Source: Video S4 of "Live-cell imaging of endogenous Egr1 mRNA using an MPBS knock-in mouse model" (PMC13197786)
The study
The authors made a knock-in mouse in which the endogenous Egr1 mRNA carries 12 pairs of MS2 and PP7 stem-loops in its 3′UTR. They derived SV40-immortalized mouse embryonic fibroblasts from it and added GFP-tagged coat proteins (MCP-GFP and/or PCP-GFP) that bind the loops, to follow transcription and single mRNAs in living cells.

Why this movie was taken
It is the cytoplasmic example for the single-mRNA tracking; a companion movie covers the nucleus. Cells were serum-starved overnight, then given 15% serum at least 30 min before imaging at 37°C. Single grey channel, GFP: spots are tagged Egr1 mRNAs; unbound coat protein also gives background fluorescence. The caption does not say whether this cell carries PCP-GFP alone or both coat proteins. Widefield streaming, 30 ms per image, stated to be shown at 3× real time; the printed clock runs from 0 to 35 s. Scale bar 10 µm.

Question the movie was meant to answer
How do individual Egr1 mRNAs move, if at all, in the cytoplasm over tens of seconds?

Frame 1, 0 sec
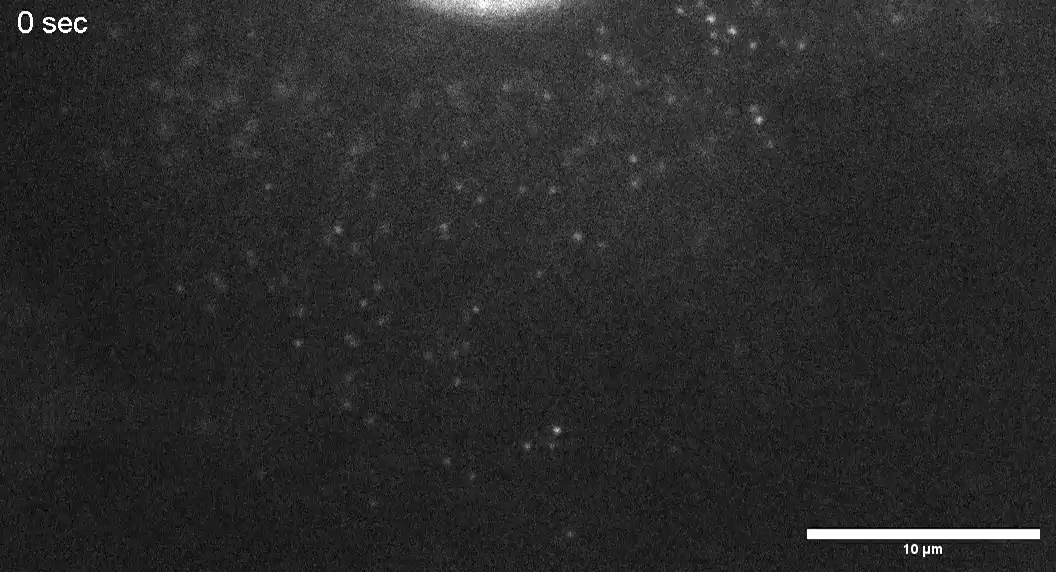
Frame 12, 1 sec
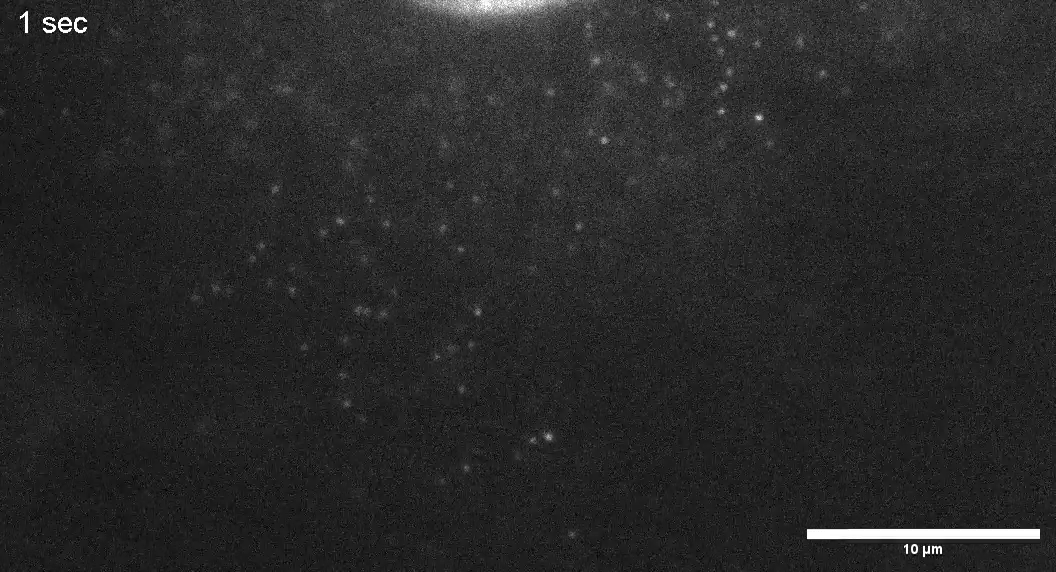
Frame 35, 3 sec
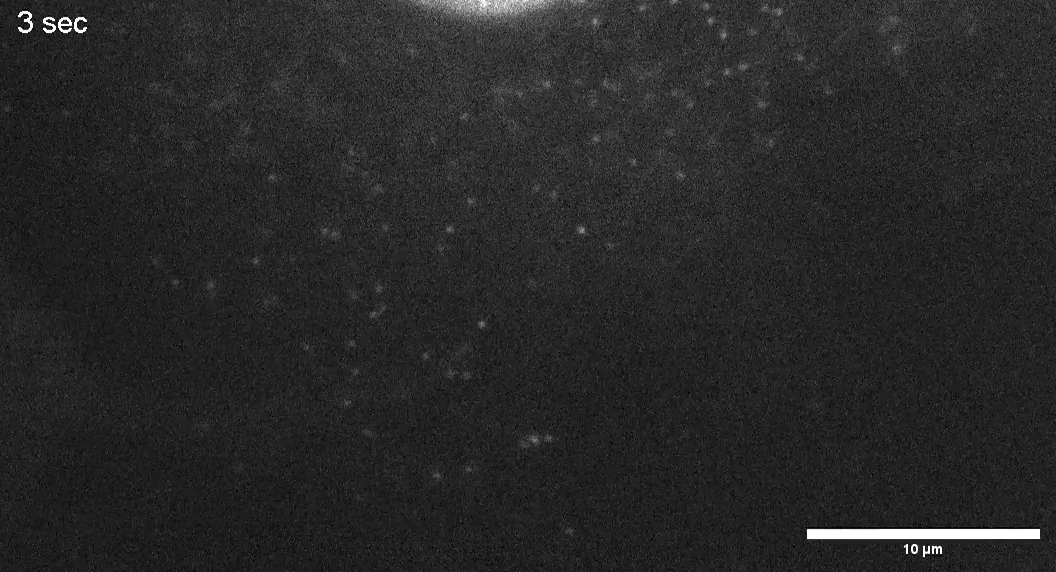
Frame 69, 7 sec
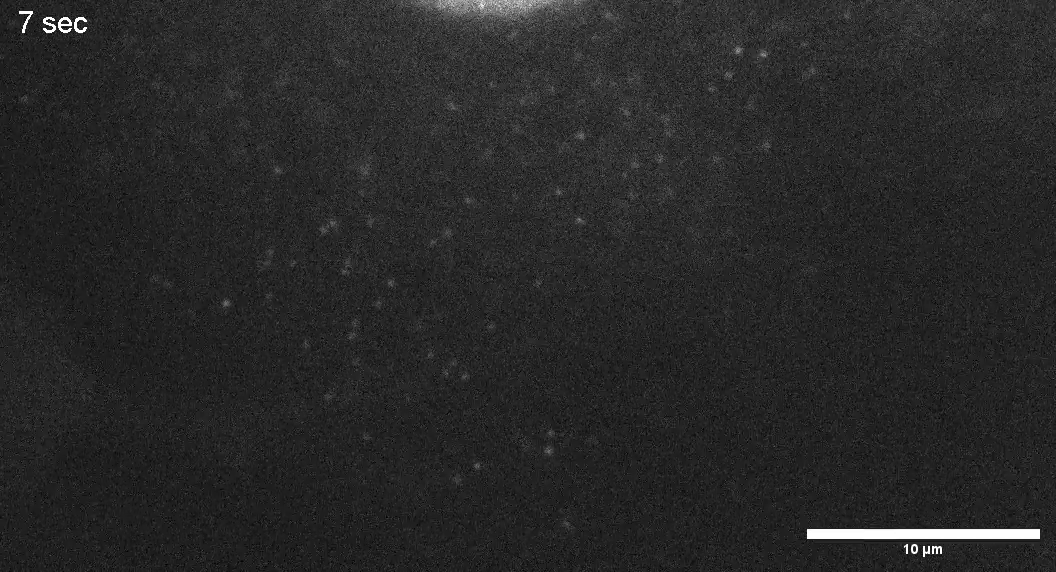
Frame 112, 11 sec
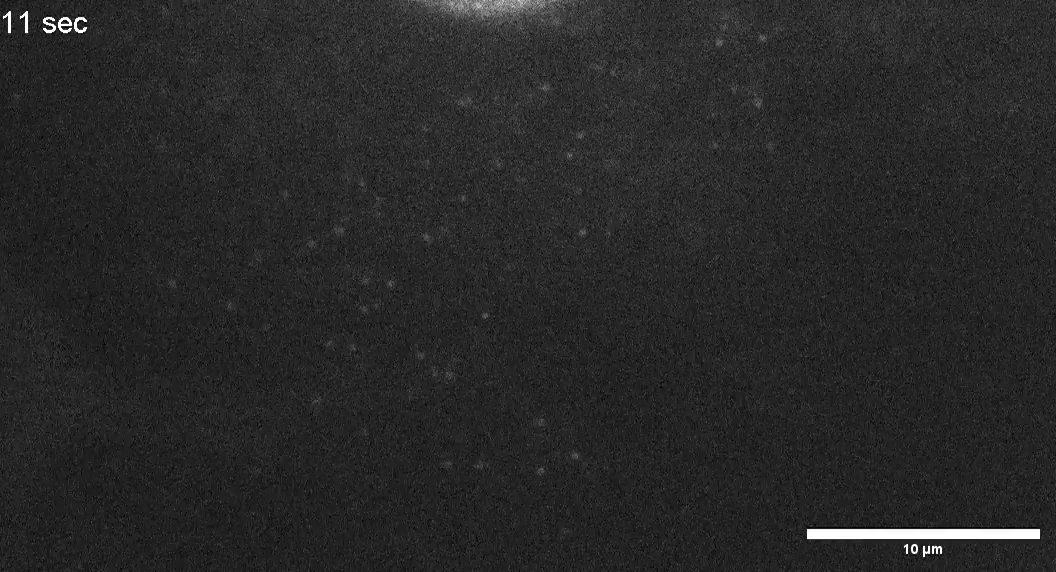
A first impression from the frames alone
The 'wanderer' of the meeting pair may be a hopper: a long stay at one spot, a shift of about 1 µm, then a second stay. Seen in frames: a spot sits within about 0.4 µm of one place in the sampled frames from 0 to about 13 sec. It makes brief approaches to the nearly fixed neighbour at 15 and 19 sec, moves about 1 µm sideways between about 20 and 23 sec, and then hovers within about 0.4 µm of the new place until about 31 sec. Inference: this looks like intermittent binding or cage-to-cage hopping rather than uniform slow diffusion. It changes the notes' reading, in which this molecule simply wandered. Hopping between holds could itself produce the low apparent D and the flattening displacement curve. Caveat: the two members overlapped at 19 sec and could have exchanged.

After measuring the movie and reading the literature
One mRNA lingers, shifts a micrometre, lingers again
One messenger RNA stayed in a small cytoplasmic region for about 20 seconds, shifted about 1.1 µm with ordinary-sized steps, and stayed again for about 9 seconds; this one track fits loose confinement that relocates, but the hop was not shown to be general and its cause was not tested.

Two limits come first. This is one molecule in one cell, with no second cytoplasmic movie. And tested across the movie, discrete relocation did not stand out: 4 of 41 other long tracks beat a slowly creeping trap at p<=0.05, against about two expected.

What is seen is sound. The mRNA can be followed beside its nearly fixed neighbour. For 13 s, 89% of its positions lie within 0.4 µm of one point; from about 22.5 to 31 s, 87% lie within 0.4 µm of a second point 1.10 µm away. It came within 0.53 µm of the neighbour near 15 s and 0.22 µm near 19 s. The neighbour did not shift with it, so this is not drift. The second stay ends in a further move after 31 s.

The two overlapped for about a second. Mobility argues against an exchange: the wanderer's diffusion coefficient was 0.055 µm²/s before and 0.064 after, the neighbour's 0.013 and 0.011, favouring no exchange by 124 log units, unless mobility belongs to the place.

Is it a hopper? The reader's refutation was that single-coefficient diffusion does as well. For this track it does not quite. A trap that relocates once beats Brownian motion and a creeping trap (0 of 159 simulations each) and fractional Brownian motion (0 of 70), and dropping the overlap frames changes nothing important. But the BIC margin over Brownian is 4.3, a creeping trap would match the gain over Brownian 6% of the time, and the track was picked by eye from tens, so p=0.006 does not survive correction.

Movie-wide, 12 of 42 other tracks beat Brownian motion where 2.6 are expected. Mild confinement or subdiffusion is therefore common in this cell, though linking errors may contribute; discrete hops are not shown.

Binding finds no support. Steps are as large in the stays as in the shift, the shift has no persistence, and a two-state step model switches almost every frame. What confines the molecule is untested.

The source paper gives each track one class and reports corralled motion; I found no within-track change in its text passages, Fig. 6 or Fig. S3. The nearest result is beta-actin mRNA switching mobility in the same kind of fibroblast; trap-to-trap hopping is published for viral RNPs at much smaller scale. What is left as new is one example.

Verdict: observation confirmed; confinement partly supported; hopping plausible for one molecule and unproven; binding unsupported.

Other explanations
1. Brownian motion with localisation error: for, step size constant, step autocorrelation near zero beyond lag 2, BIC only 4.3 worse. Against, p=0.006. Selection weakens that; 23%.
2. Creeping confinement or viscoelastic subdiffusion: for, movie-wide excess over Brownian (12 of 42) but hardly over a creeping trap (4 of 41); average step anti-correlation -0.066, -0.049, -0.026 at lags 1-3, of which lag 1 may be localisation error; fBm exponent 0.81. Against, for this track the relocating trap fits better. 40%.
3. W and F swapped while overlapped at 18.8-20 s: for, unresolved about 1 s; F's brightness fell from 34 to 19.5. Against, W's D is 0.055 before and 0.064 after, F's 0.013 and 0.011; no swap favoured by 124 log units. Fails if mobility belongs to the place. About 7%.
4. Stay 2 is the third spot from (619,251): against, W is followed through the shift while that spot remains faintly at its own place at 21-25 s. Under 5%.
5. Drift: excluded by steady F.
6. Motor transport: against, no step persistence in the shift. Under 5%.

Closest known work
Nearest: PMC4764586 (opened by keyword). Endogenous beta-actin mRNA in SV40-immortalised MEFs; HMM-Bayes shows single mRNAs switching between slow and fast states on seconds, corralled near focal adhesions, faster after puromycin. Same: MS2 knock-in MEFs, within-track changes of motion. Differs: switching of D with short slow states (0.3-1.3 s), not two ~10-20 s stays at unchanged D. Left as new: that pattern, in one Egr1 molecule.
PMC7326962 (opened by keyword): VSV nucleocapsids hop trap to trap in A549 cytoplasm. Same pattern; differs: viral RNP, traps of sigma 0.06 µm, stays about 1 s, hops 0.17 µm.
PMC6226389 (opened by keyword): harmonic-well HMM on lipid tracks; same model family, different object.
PMC12700784 (opened by keyword): slow and fast NOTCH2 mRNA populations, puromycin-sensitive; no hops.
PMC11347133 (not opened, search listing only): stationary, confined and free mRNAs in stress granules.

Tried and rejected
First Viterbi tracking swapped W and F; redone with region masks. Early trap fits left the confinement rate stuck at its start value; fixed in a check, and the fBm bootstrap rerun with the fix. Rejected: bimodal dwell/hop step sizes, directed shift, drift and third molecule. Came out against the finding: discrete relocation across the movie (4 of 41; 1 of 42 timed out; 19 simulations per track, so coarse). Cannot be run: puromycin and cytoskeletal drugs, a second cytoplasmic cell, uncompressed 30 ms frames. Searches: checks.

